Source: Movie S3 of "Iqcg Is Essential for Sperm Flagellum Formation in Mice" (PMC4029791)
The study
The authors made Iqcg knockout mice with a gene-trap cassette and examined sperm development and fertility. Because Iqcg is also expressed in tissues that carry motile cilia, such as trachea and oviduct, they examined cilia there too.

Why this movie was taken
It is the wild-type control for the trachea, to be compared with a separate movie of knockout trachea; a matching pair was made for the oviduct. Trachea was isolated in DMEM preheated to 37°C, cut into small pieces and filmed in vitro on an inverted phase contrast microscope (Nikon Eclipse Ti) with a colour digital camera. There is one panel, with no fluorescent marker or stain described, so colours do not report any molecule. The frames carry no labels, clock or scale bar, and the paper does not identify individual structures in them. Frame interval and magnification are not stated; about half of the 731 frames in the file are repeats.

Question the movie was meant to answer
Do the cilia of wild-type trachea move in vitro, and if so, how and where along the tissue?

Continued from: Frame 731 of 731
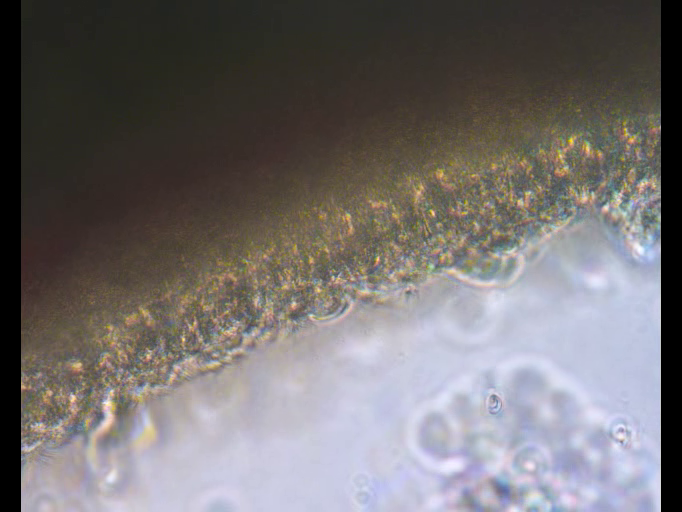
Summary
In mouse trachea generally, dynein-driven bending lets multiciliated cells sweep mucus toward the larynx. Here, the explant's cilia beat throughout the movie, but only in patches. The rim just beyond the stubs and the rim near the smaller dome change shape at each distinct image; a spot in the granular layer beside the larger dome and a notch at the far upper end do so more weakly. These changes are several to more than ten times larger than on the quiet rim between, repeat about every 2.1 to 2.5 distinct images for most of the movie, and do not weaken from frame 13 to 731. The fine tuft at the far lower end keeps its slant to within a few degrees, so it is not visibly beating. Its fading near frames 251 and 501 came from compression.

The fluid moves slowly. The small body over the clump, a rounder body beside it and the neighbouring pair drift almost equally, by roughly one body length or a little more, toward the far lower end and away from the epithelium, while the clump and tissue stay put. Meanwhile a dark speck travels along the edge of the larger dome and past it from about frame 169 to 501. The domes keep their outlines, so no progressive blebbing was visible.

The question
Yes, wild-type tracheal cilia move in vitro. They move as a rapid, rhythmic beat in at least four separate places: beyond the stubs, near the smaller dome, beside the larger dome and at the upper-end notch, with still rim, still domes and a still tuft elsewhere. The notch keeps a different apparent rhythm from the stretch beyond the stubs, so distant patches are not locked to one beat. The movie does not show stroke direction, true frequency or a wave within a patch, because the beat is close to or faster than the sampling. The slow drift toward the far lower end shows fluid transport, roughly along the tissue, but does not prove that cilia drive it.

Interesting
1. The patches beat at unequal apparent rhythms. All are sampled alike, so cells in different patches must run at different rates; I am fairly sure of this. Differences in load, damage or local signalling could set them. Video at 150 frames per second or more, as advised for airway cilia (PMC9178357), would give true rates and show whether neighbours form waves.

2. Three suspended bodies and a speck drift the same general way, while a blurred outline by the far-end tuft moves or spreads the opposite way, toward the stubs, from about frame 267 to 543. Ciliary pumping from separate patches could set up such uneven flow; convection could too. The drift is clear, its cause is not. The bodies tumble as they go and may be shed cells, possibly erythrocytes. Tracer beads near and far from the epithelium, before and after blocking dynein (for example with ciliobrevin), would test this, with a cilia-free piece as a control.

3. The far-end tuft stays still although a beating patch lies just beyond the stubs. It could be immotile or stuck cilia on cells damaged by cutting, or strands of mucus. Its stillness is clear, its identity a guess. Staining for acetylated tubulin after filming, with a viability dye, would separate these.

